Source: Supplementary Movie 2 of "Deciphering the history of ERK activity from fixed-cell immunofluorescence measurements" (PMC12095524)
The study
The authors film ERK activity in living cultured cells with a FRET biosensor, fix the same cells straight afterwards, stain them in repeated rounds for ERK-related proteins, and use models to relate the two kinds of data.

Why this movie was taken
It shows the raw data for one cancer line, HCC827 (human lung adenocarcinoma, EGFR E746-A750 deletion), stably expressing the biosensor EKAR3.1, which also serves as the nuclear marker. Single panel. Live part: gray/light orange means low ERK activity, dark orange/red means high. EGF (0.1 ng/ml) is added at 3 hr; images are taken every 6 min with a 20x objective, and a clock (hr:min) is printed. After the live part come grayscale immunofluorescence images of the fixed cells, each labelled with its target (for example DUSP6). Scale bar 100 µm. Total live duration for this movie is not stated. Intensities are comparable with the A549 and MCF7 movies.

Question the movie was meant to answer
How does ERK activity behave over time in individual HCC827 cells, before and after EGF, and how are the stained proteins distributed among the cells afterwards?

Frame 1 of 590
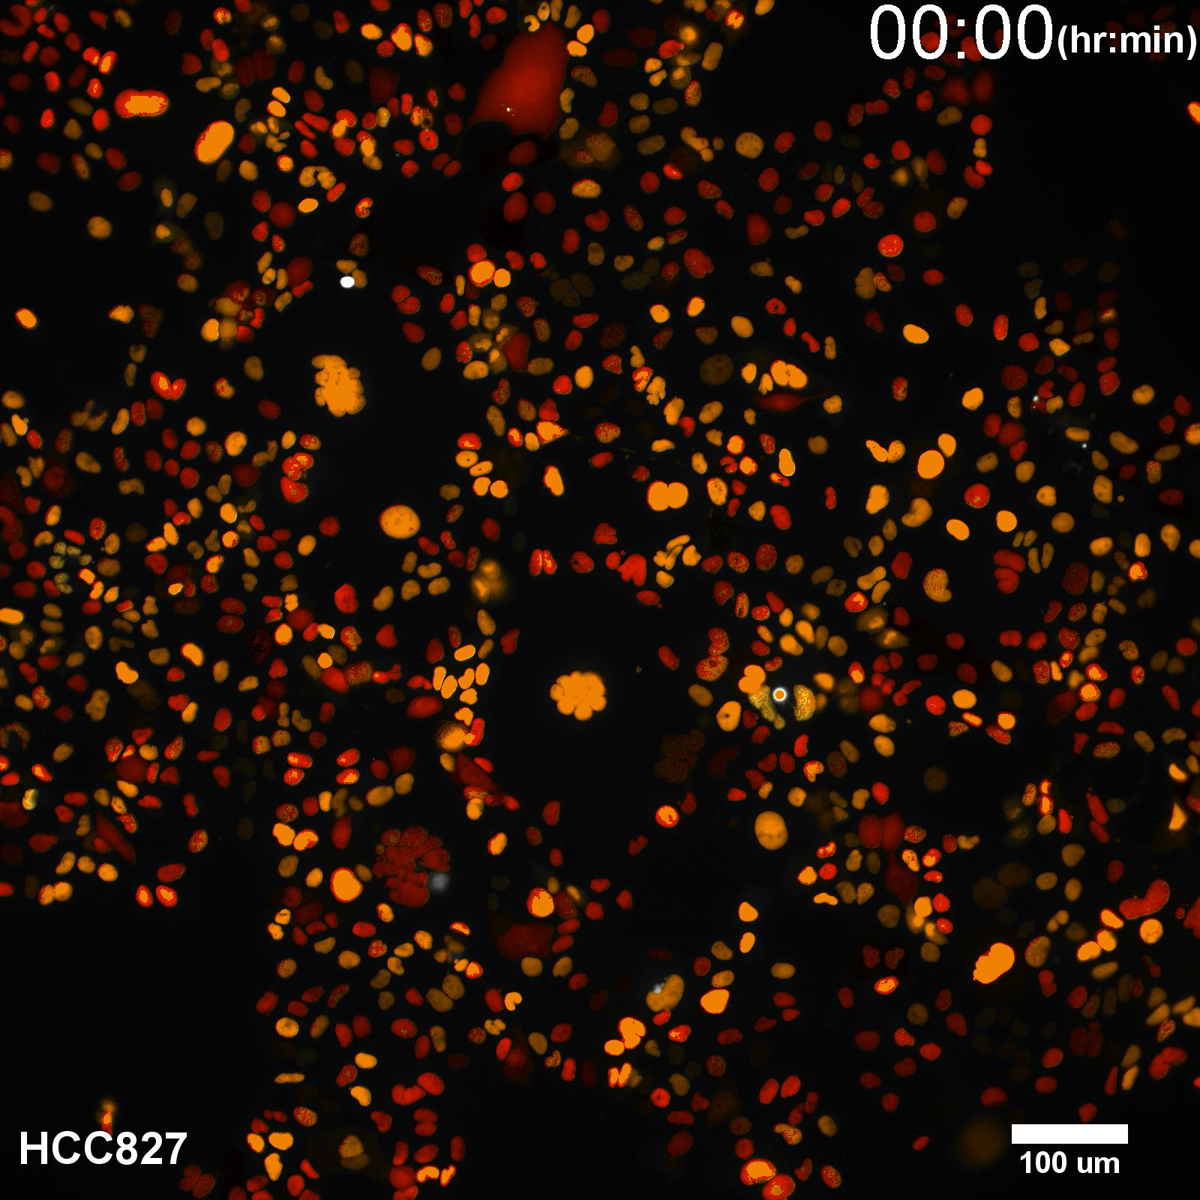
These HCC827 lung adenocarcinoma cells carry an EGFR with an exon 19 deletion, which from other work is known to signal without ligand through RAS, RAF and MEK to ERK. Active ERK phosphorylates the EKAR3.1 sensor, changing its FRET, while phosphatases reverse the mark, so the sensor follows the current balance of kinase and phosphatase. ERK also induces its own brakes, such as the phosphatase DUSP6, which build up more slowly and could retain a trace of past activity. The experiment asks how a low EGF dose, due at 3 hr, shifts a pathway that the mutant receptor may already be driving, and what the later stains preserve of that history.

Before EGF, the population is already split: about half the nuclei report high ERK activity and half low, and the two often sit side by side. Because neighbours share medium, the difference probably arises within cells, from receptor level, feedback strength or pulse timing, though local ligand release could contribute. One frame cannot separate pulsing from stable differences. Several giant, lobed nuclei suggest polyploid cells after failed division; the central one lies in a wide nucleus-free zone, which could be its own unlabelled cytoplasm or bare substrate. These giants also read differently for ERK, so size alone probably does not set it, although nuclei bright enough to saturate the display are drawn as low, which makes the low reading of the two brightest giants less certain.

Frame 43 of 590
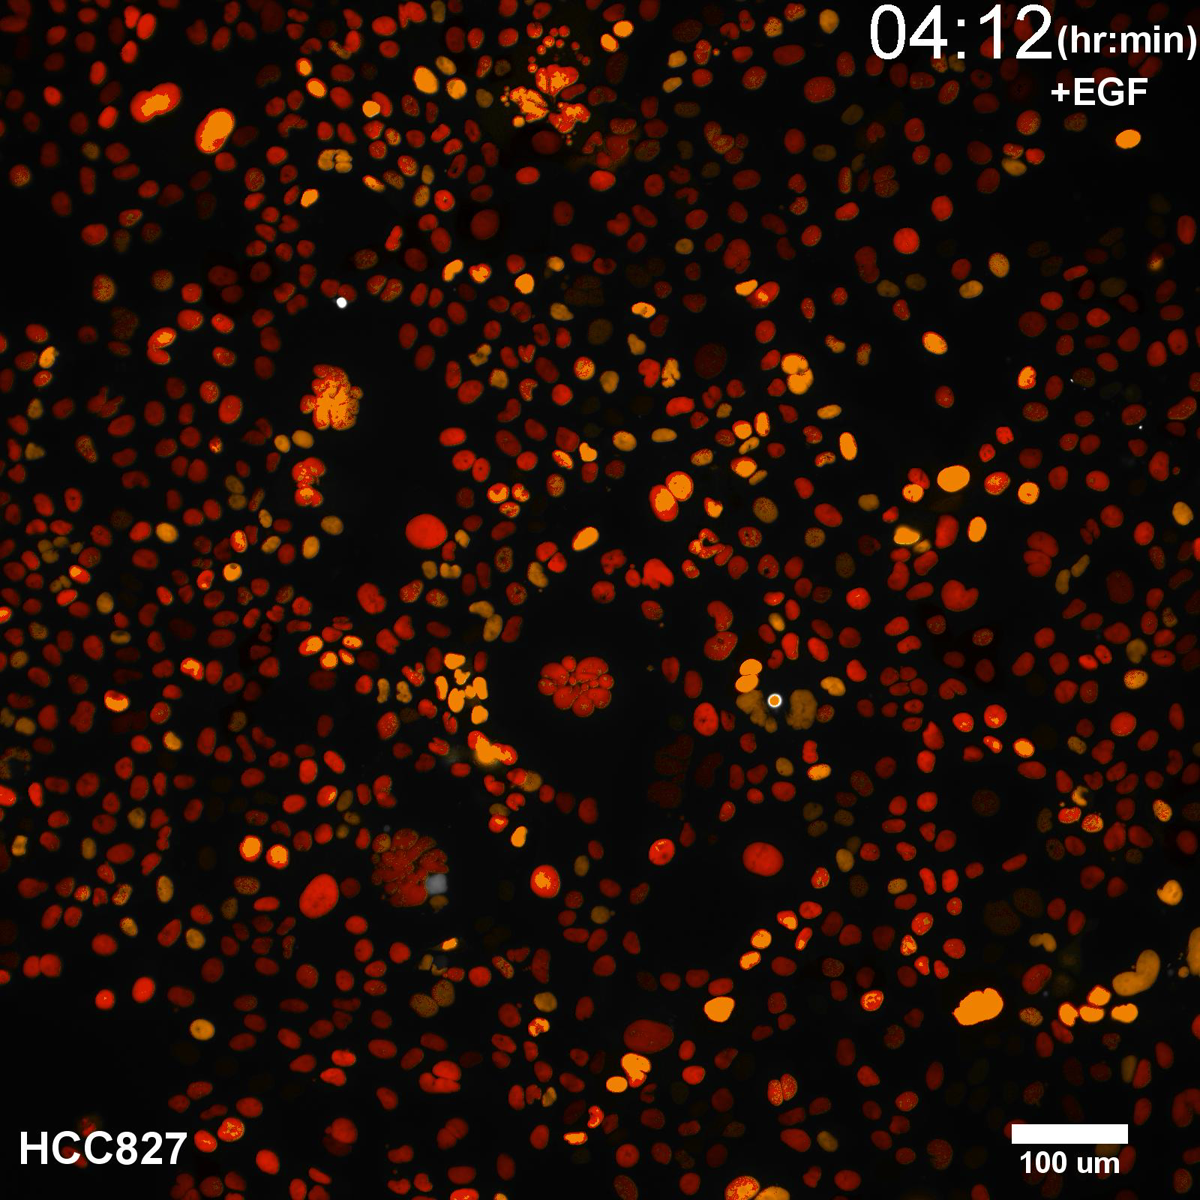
EGF lifts ERK in a population that is already largely active but no longer rising. High-ERK nuclei climb from about half at 00:00 to nearly three quarters by 00:48, probably through recovery from handling, released ligand or mutant EGFR signalling, then level off and slip to about 68% by 03:00. Within 18 min of EGF the share reaches about 80%, and it is still there at 04:12. The recruits are mostly cells that had been low: of 44 followed nuclei that were low just before EGF, 32 were high during the following hour, while only 8 of 107 high ones fell. The A549 cells in the companion movie start with only about 3% high, so HCC827 has an unusually high baseline. The act of adding liquid could still supply part of the step.

The central giant, low throughout the first 3 hr, turns high between 03:12 and 03:42 while its nuclear cluster spreads by about 40% in area, as if the cell flattens in response. ERK state is not fixed before EGF either: the lower-left giant goes from high to low and back to high.

The large cell near the top carries sensor throughout its body at first, as expected when the nuclear envelope is open in mitosis. It begins to cleave around 01:54, and nuclei then re-form in about three abutting clusters plus a scatter of small ones. This fits a multipolar division with missegregated chromosomes and no clean separation, supporting the polyploidy idea. Meanwhile, cells spread into the gaps, beginning before EGF.

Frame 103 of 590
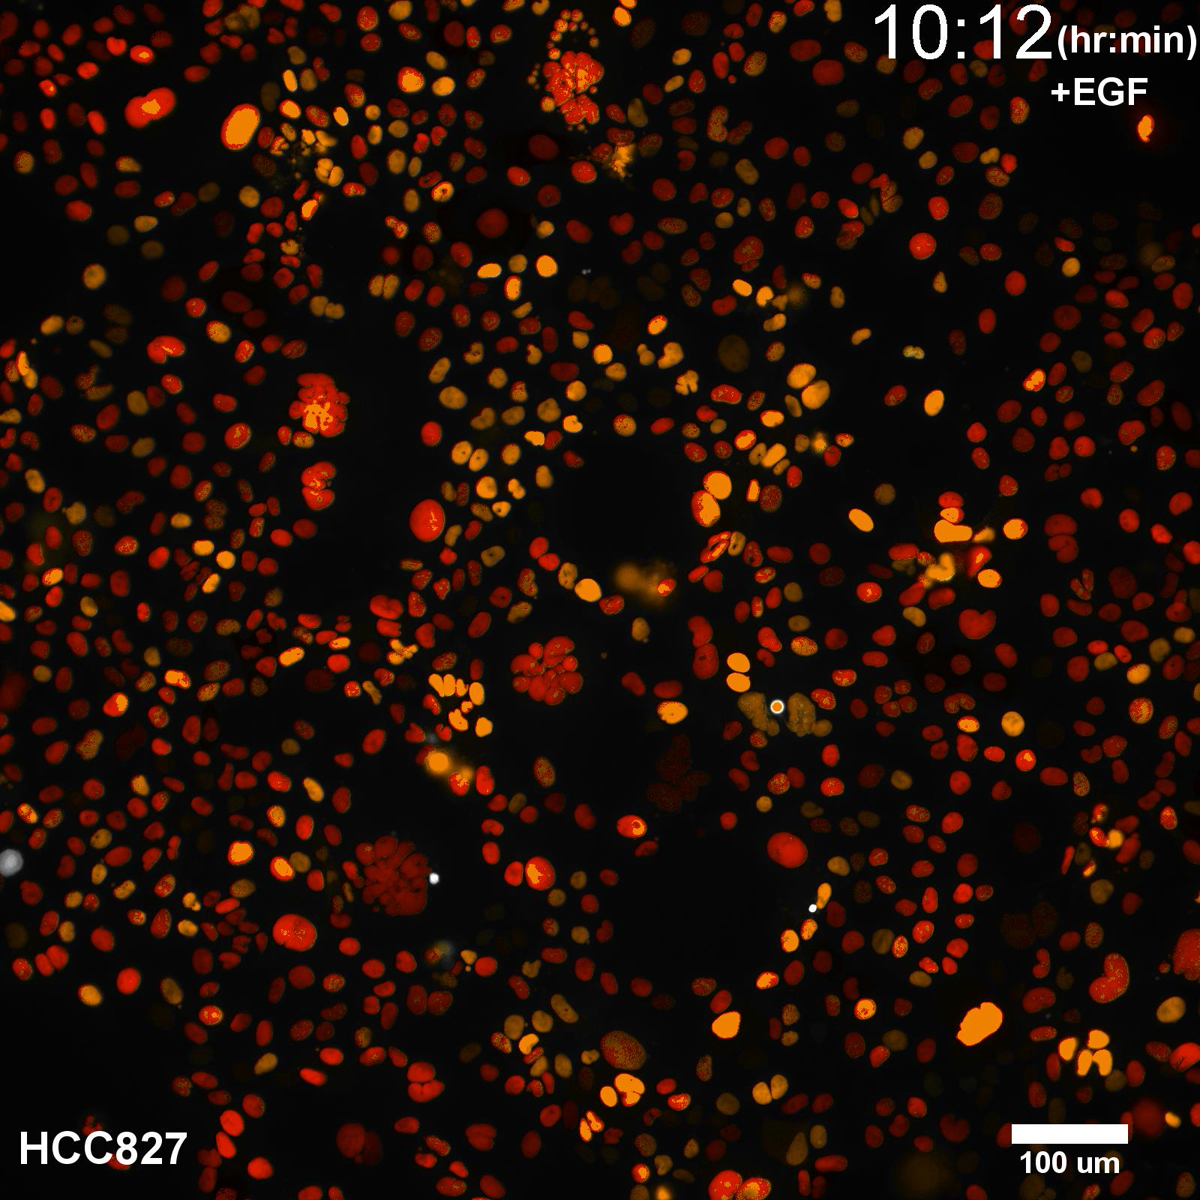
The EGF response fades and individual cells keep switching. The share of high-ERK nuclei peaks near 84% at about 05:12, then falls to about 71% by 07:00 to 09:00, close to its level before EGF, as expected when feedback and ligand loss oppose a low dose on top of a steady mutant drive. The central giant drops to low from 04:30 to 05:06, is high again until about 07:18, low until about 08:36, then high. Its lobes switch almost together, probably because they share one cytoplasm and one supply of active ERK. This fits delayed negative feedback on a continuously driven pathway, although its cluster is also more compact and brighter in the low spells, so thickness could exaggerate the contrast. The large, faint lobed pair to its right stays low, so some differences are stable.

By 10:12, about 70% of the nuclei around and above the new central gap are low, against 29% in the whole field, suggesting local coordination, perhaps through shared ligand, mechanical contact or a dying neighbour. In other epithelia, apoptotic cells send ERK waves through their neighbours (PMC11308913), but those raise ERK. Beside that gap, a lobed nucleus crumples within about 25 min from 08:50, shrinks to half its area, brightens, and ends as drifting, blurred remnants. It is probably dying and leaving the layer; its apparent drop in ERK comes with a brightness that saturates the display and should not be trusted.

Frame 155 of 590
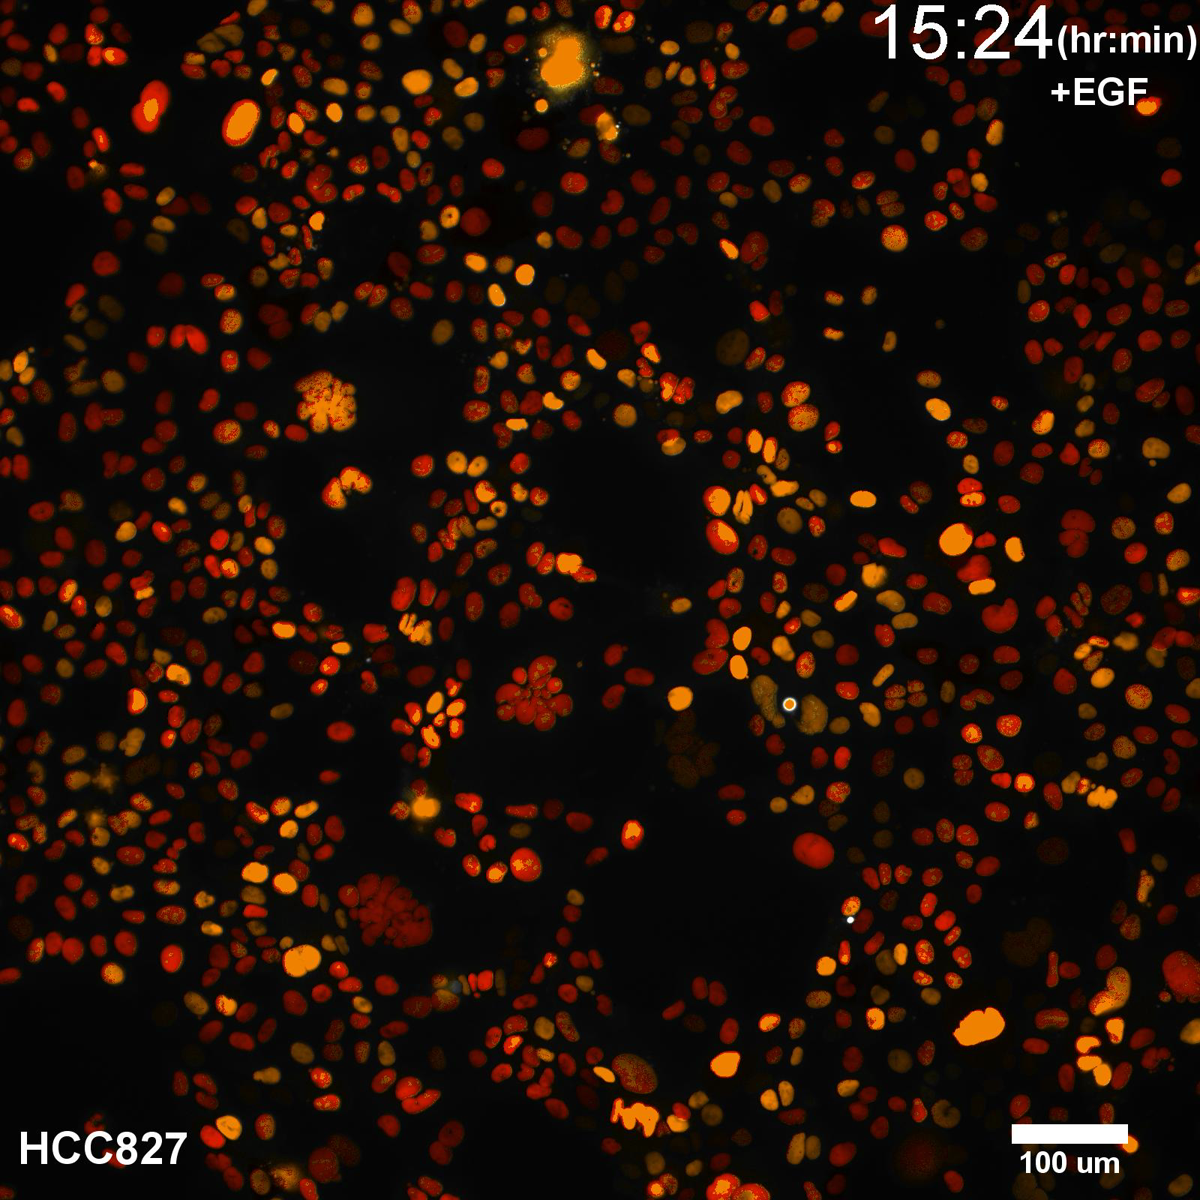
The pathway keeps producing irregular, cell-specific episodes rather than a regular rhythm. The central giant, which switched repeatedly before, now stays high without a dip from 08:42, so a simple delayed-feedback oscillator no longer fits it well. The upper-left giant does the opposite, turning low at about 12:06 and showing only a partial flicker of recovery near 15:24. The lobed nucleus beneath it falls slightly later, perhaps through shared cytoplasm or local signals. The low patch above the central gap breaks into mixed high and low cells, so that coordination was temporary, while the large lobed pair stays low.

A natural control appears at 13:00, when the plate shifts just as it did at the EGF addition, with no addition printed. High-ERK nuclei rise from about 64% to 73% within 20 min and are back to 68% within another 20 min. Handling alone can therefore probably raise ERK in these cells, so part of the initial EGF step may be mechanical, though the EGF response was larger and lasted for more than two hours.

Some large cells die or leave the layer. A big round nucleus near the upper-left giant crumples and brightens from about 11:00, then rounds up, blurs and disappears by 13:24. The multinucleated top cell holds its many lobes until 13:30, then within half an hour crumples into dense masses and a rounded body shedding small fragments, which looks more like death than another mitosis. Both become too bright or blurred for a reliable ERK reading.

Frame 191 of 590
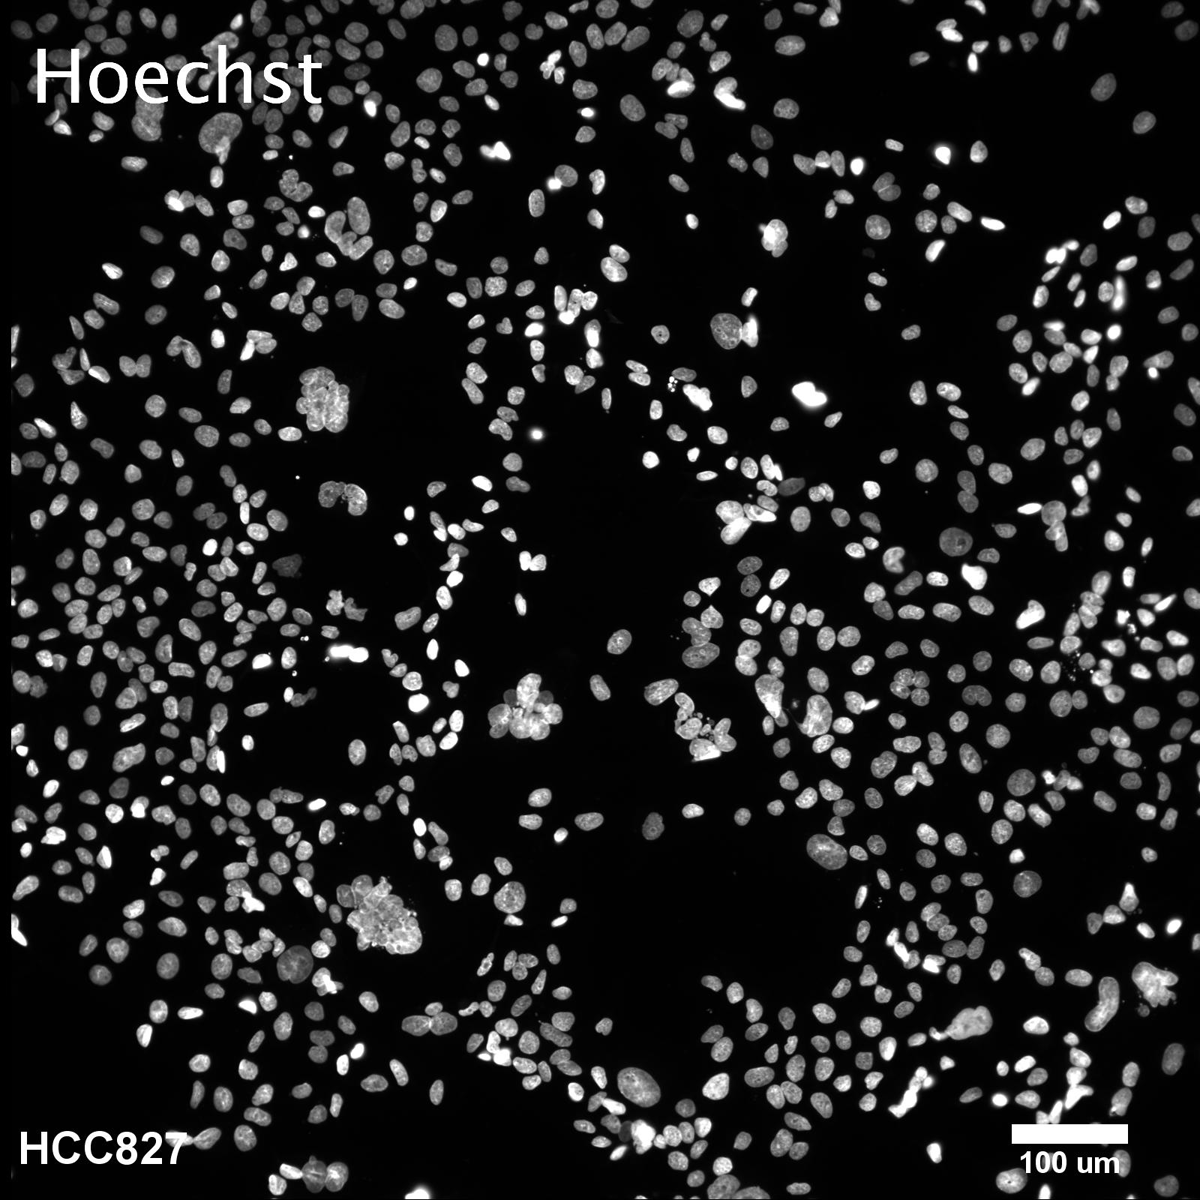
Live signalling ends at 18:54 with the population still mixed, so cells are fixed at different points in their ERK histories. About 65% of nuclei are high over the last hours, slightly below the level before EGF, so the low dose leaves no lasting rise. Among 170 nuclei followed from just after EGF, about a quarter are high almost throughout, only about 4% are low throughout, and the rest switch, typically several times. The central giant stays high, the upper-left giant returns mostly to high from 17:36, the lobed nucleus beneath it stays low, and the large lobed pair remains low. A small cell beside the central giant meanwhile alternates between states, so stable and pulsing behaviours coexist late after EGF.

Hoechst now reports DNA independently of the sensor. Each giant contains a cluster of DNA-bearing lobes, and the faint cell right of the central giant proves to be another multilobed cell with small DNA fragments. That cell expressed little sensor, and the fragments resemble micronuclei, supporting failed segregation. The gaps contain almost no DNA, so unlabelled cells do not fill them; giant cytoplasm or bare substrate remains possible. The top cell's large rounded body is gone, leaving only a small lobed nucleus near its site, as expected if a dying, weakly attached cell was washed away. Scattered small, very bright nuclei have condensed chromatin, from mitosis or death.

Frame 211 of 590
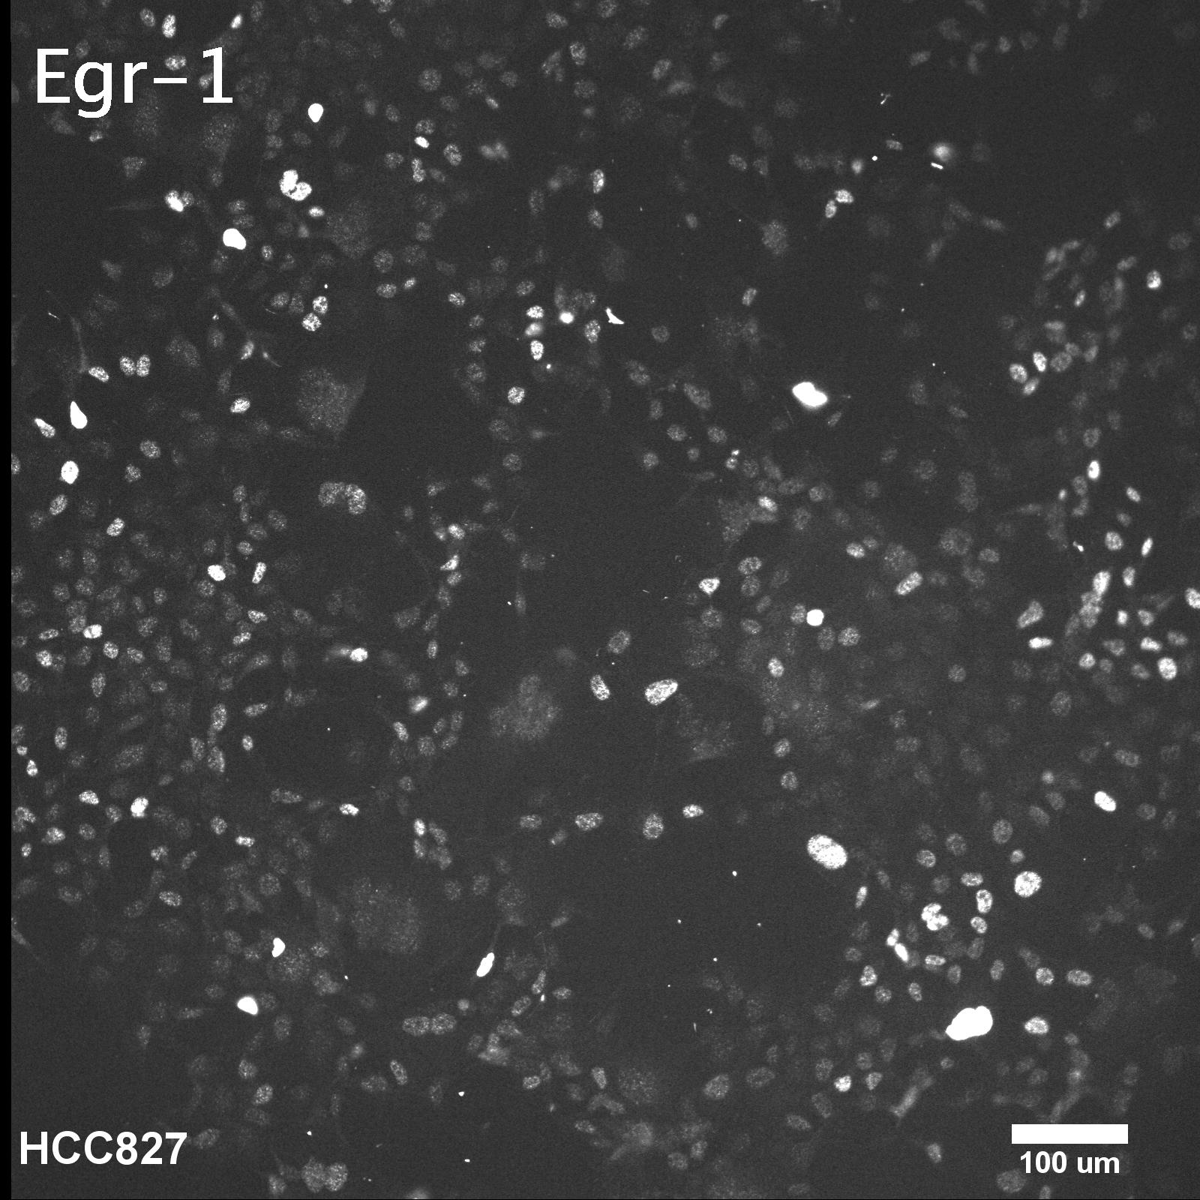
The fixed cells now show which nuclei hold Egr-1, a transcription factor encoded by an immediate-early gene that ERK switches on. From other work, its mRNA and protein are short-lived, so it tends to report a recent rise in ERK rather than total past activity. Here Egr-1 is mainly nuclear and very uneven: a minority of nuclei are strongly positive, while many others with clear DNA are barely above background. Across about 300 followed nuclei, Egr-1 rises only weakly with ERK activity in the final hour, so current ERK explains little of this spread.

The central giant is telling. Its ERK sensor stayed high without a dip for ten hours, yet its lobes are only about as Egr-1 positive as a typical nucleus, whereas two small nuclei to its right are bright. Sustained ERK has probably let Egr-1 adapt through feedback repression and turnover, though dilution in a huge cell is possible. The other giant clusters are also dim, but a large nucleus beside the lower gap is strongly positive, so nuclear size alone does not prevent expression.

Positive cells are somewhat commoner near the right side, suggesting shared local signals. Some compact bright bodies also have intense Hoechst, so dying cells may be binding antibody nonspecifically.

